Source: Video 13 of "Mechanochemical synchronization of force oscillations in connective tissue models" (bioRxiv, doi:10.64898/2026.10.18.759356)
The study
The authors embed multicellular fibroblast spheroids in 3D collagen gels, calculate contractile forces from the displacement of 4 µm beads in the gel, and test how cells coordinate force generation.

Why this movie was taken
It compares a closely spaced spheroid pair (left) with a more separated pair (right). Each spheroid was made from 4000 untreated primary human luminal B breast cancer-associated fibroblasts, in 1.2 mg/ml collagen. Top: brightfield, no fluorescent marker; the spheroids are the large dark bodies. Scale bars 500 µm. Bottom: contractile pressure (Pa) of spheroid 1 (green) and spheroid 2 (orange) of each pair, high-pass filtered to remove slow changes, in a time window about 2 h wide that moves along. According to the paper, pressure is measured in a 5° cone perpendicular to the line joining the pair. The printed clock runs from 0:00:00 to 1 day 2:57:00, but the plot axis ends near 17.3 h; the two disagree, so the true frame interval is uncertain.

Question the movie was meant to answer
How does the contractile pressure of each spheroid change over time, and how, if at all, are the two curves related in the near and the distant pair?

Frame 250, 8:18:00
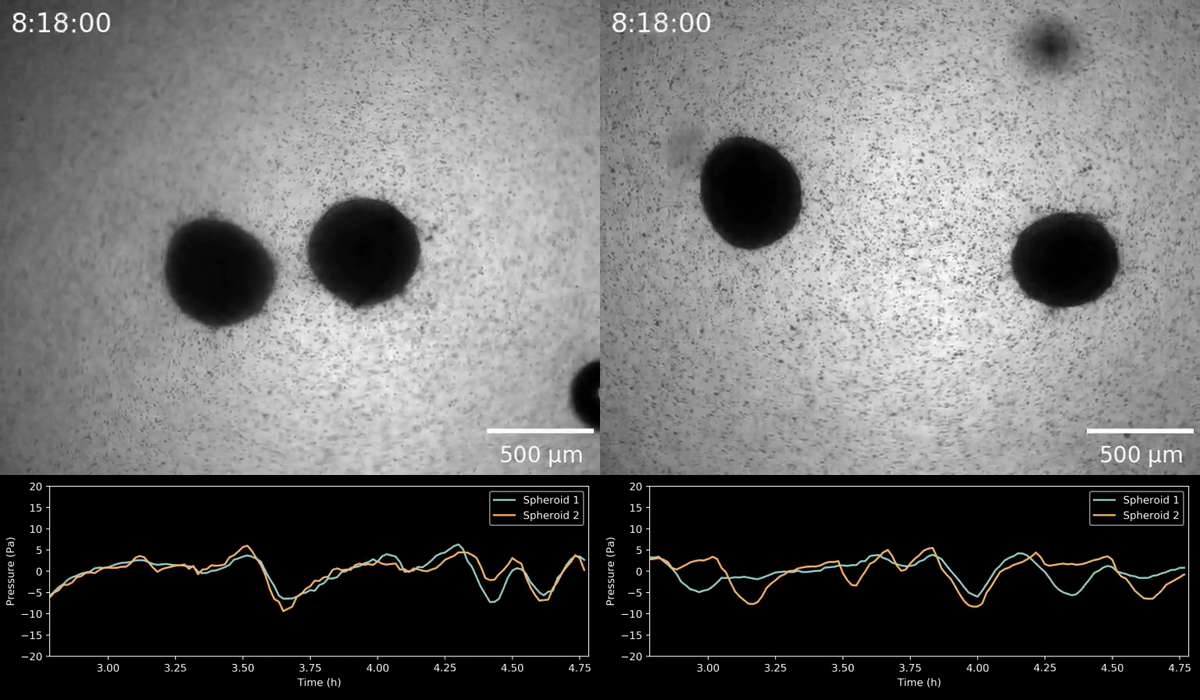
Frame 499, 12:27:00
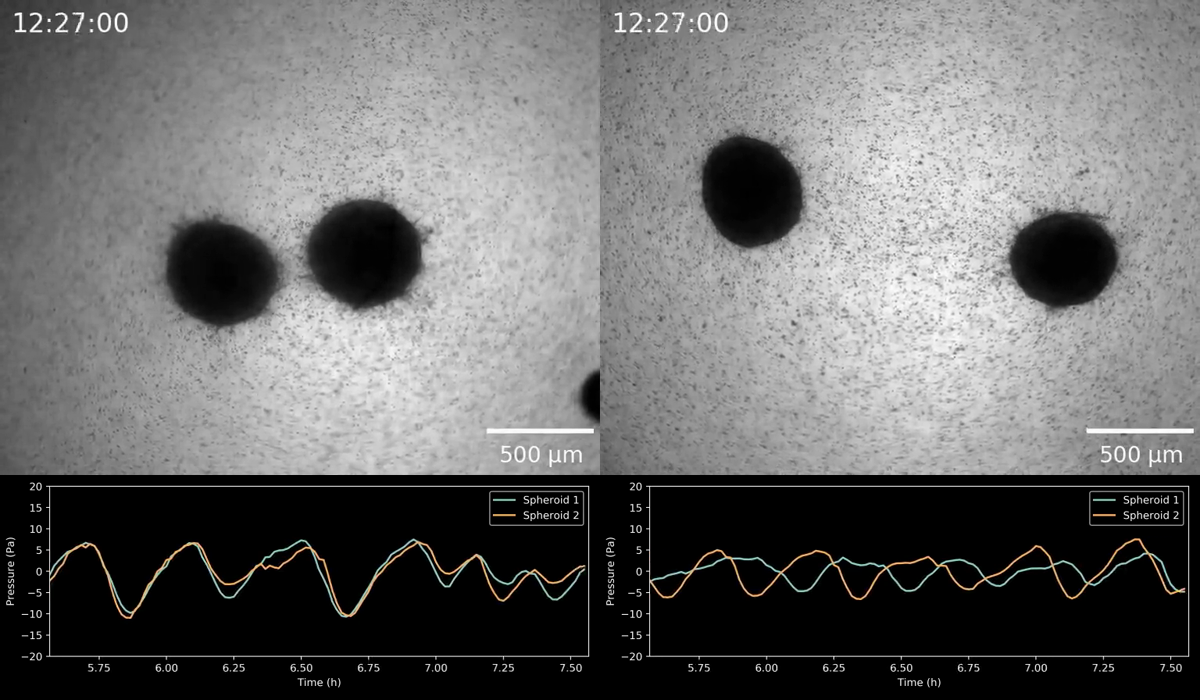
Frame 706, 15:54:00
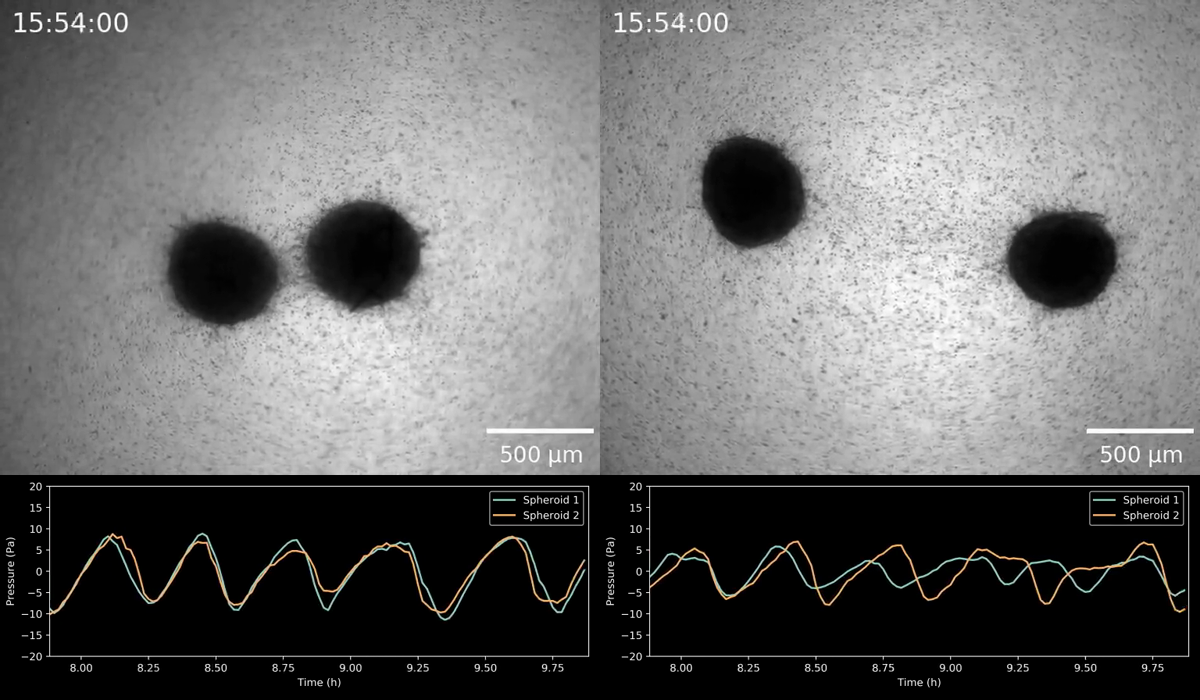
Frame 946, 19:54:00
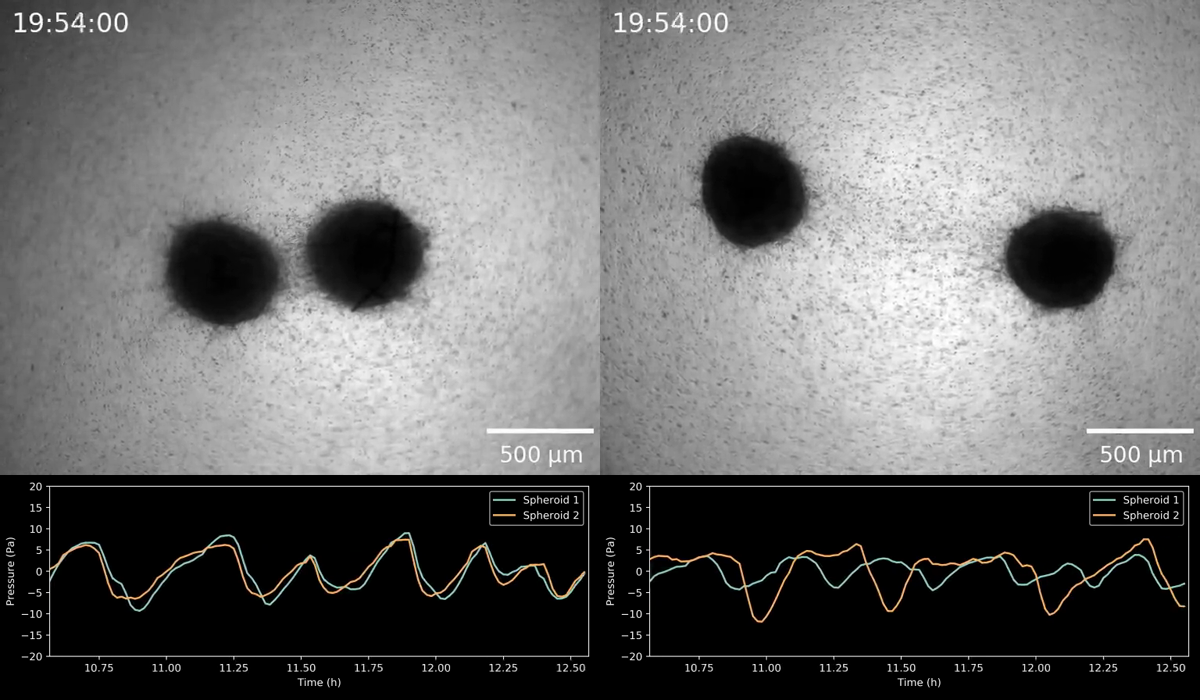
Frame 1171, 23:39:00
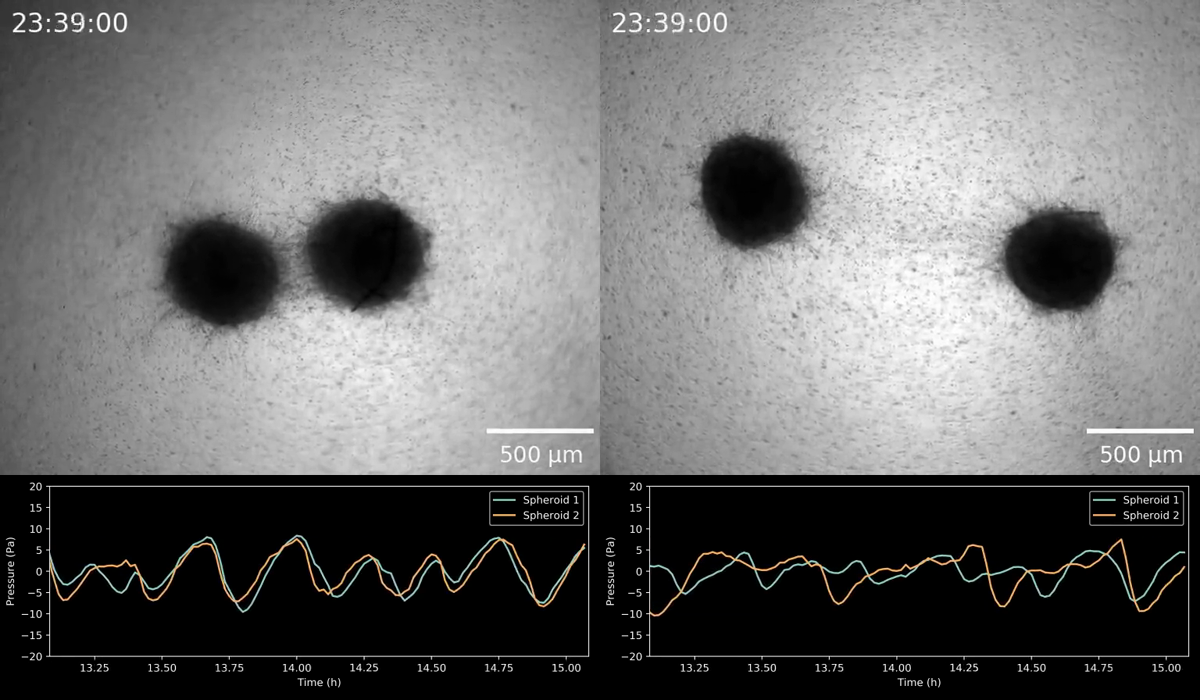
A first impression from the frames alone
Two fibroblast populations keep one shared, irregular contraction rhythm across a cell-free gap. From about 4.3 h on the plot axis the near spheroids release and rebuild contraction together for about 13 h. They stay matched even when intervals vary between roughly 0.2 and 0.5 h and peaks between about +1.5 and +9 Pa (clearest near 11.5-13 h). Two independent clocks would hardly match such variable intervals. On the shared time base worked out in the notes, the synchrony began while the margins were smooth and about 200 µm apart. Collagen-borne tension is therefore the likeliest link. A soluble signal would need about 1-2 min across this gap for a small molecule, so it is not excluded.

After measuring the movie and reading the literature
Matched spheroid pulses are partly overlapping gel motion
In the one near pair shown, two fibroblast balls give almost identical irregular force curves, as the paper reports, but each curve is read from gel that both balls move, so the curves overstate how tightly the balls are really coordinated.

No movie here cuts or softens the gel, so the mechanism is untested. What can be tested is whether the match exists and what the curves measure.

The match is real. In the one near pair, 38 of 39 releases pair within 6 min and r = 0.89 at zero lag; in the one far pair, events match at chance. Tracking the gel beads reproduces all four curves. It also settles the clock: frames are 1 min apart and the scrolling plot lags the pictures by 2-10 h. Synchrony starts by 1-3 h, earlier than reported. At 4.2 h the margins are smooth and ~210 µm apart; later, protrusions and haze fill the gap.

It is the paper's own headline: Fig. 6e reports P = 0.89 for a pair from this video and Fig. 6d plots the same sequence.

The inference that independent clocks could hardly match fails for these curves. Each "pressure" is read in a cone perpendicular to the pair. In 2 of 2 single-spheroid movies, a cone around an empty point ~0.7 mm away reads about half of the signal at r 0.95-0.99. Simulated independent spheroids in the near geometry give cone r 0.82-0.95 and match 78-89% of minima; I measured 0.92 and 57 of 64. Irregular timing is no protection, because both cones see the same pulses.

Some real coordination probably remains. At the spheroid edges, contraction across the axis matches in 58 of 64 minima (r 0.82), above every independent simulation (80%, 0.77). Area strain matches in 44 of 67, just above chance (max 41). Calibrated on the far pair, the near cone also exceeds independence.

Several results go against that. Contraction along the axis matches in only 22 of 65 minima (r -0.07), although gap motion biases this down. Separating the sources gives r 0.12-0.61 depending on assumed decay, at chance matching for the best-fitting decay tried. Other results go against my own model: a flat kernel predicts 0.72 for the far cone, measured 0.33, and no single isotropic kernel fits all four measures.

I infer partial coupling, source correlation about 0.3 (0-0.6), in this pair only. Collagen tension is a plausible carrier, not shown. Mechanical synchrony of separated cells is already known in cardiomyocytes. Decisive tests: subtract the partner's field in all Fig. 6f pairs, use virtual partners as the null, and cut the gel during cycling.

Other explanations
1. Tight entrainment by collagen tension, r ~0.9 between sources (paper, first reader). Against: the model with source r 0.6 already gives axial 0.29-0.62 and area 0.58-0.81; measured -0.07 and 0.37. ~10%. As carrier of a weaker coupling, tension is plausible but untested; gap gel moves as a block in the unmatched far pair too (inner-side r -0.97; near -0.96).
2. Independent oscillators plus overlap only. For: cone r and matching, axial mismatch, separation at exponent 0.5. Against: edge r 0.82 and 91% matching exceed all runs. ~20%.
3. One active, one passive spheroid. Two sources fit better (R2 0.81 against 0.65-0.69 at exponent 0.5), and both shorten locally, sd ~0.5 px. <5%.
4. Soluble signal as carrier: not testable here; zero median lag does not decide. <10%.
5. Stage, focus or temperature: near and far panels do not correlate. <3%.
6. Plotting artefact: raw beads reproduce the curves, so excluded.

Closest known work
Nearest, opened: PMC13738475, the source preprint (read by DOI), same pair, curves, statistic and claim. What is left as new is only the test of the readout: virtual partners in single-spheroid movies and near-edge measures, plus the plot-picture lag.
PMC5797104 (opened): theory of driven cardiomyocytes; describes Nitsan et al., cardiac cells ~100 µm apart on an elastic gel synchronising mechanically. Same kind; differs in cell type, time scale and in having a mechanical-probe test.
PMC6478854 (opened): rhythmic fibroblast pulling in collagen felt by macrophages hundreds of µm away; no mutual synchrony.
Seen as abstract only: PMC8313529 (cardiac spheroids communicating mechanically), PMC3653915 (myofibroblast oscillations depend on mechanics), PMC7192581 (the force method, based on spherical symmetry, which a close neighbour breaks: inference).

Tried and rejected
- Aligning beads to the plot by its visible window: r ~0; an affine fit found the true time base.
- Far-pair interval correlation 0.99: artefact of comparing only chance-matched events.
- Leader: median lag 0; a 10-13 h lead of 1.75 min at minima shrinks to 0.3 min at steepest release.
- SI Video 7 as an independent test: common gel motion makes it inconclusive.
- Single-source passive model: poorer R2.
- Axial shortening as a clean test: the shared moving gap biases it negative; kept as a measurement against coupling.
- My earlier idea that a flat kernel explains everything: refuted by the far cone and by near edge matching.
- SI Video 2 pulses are weak (sd 0.12 px) and only 87-93% coherent in its second half.

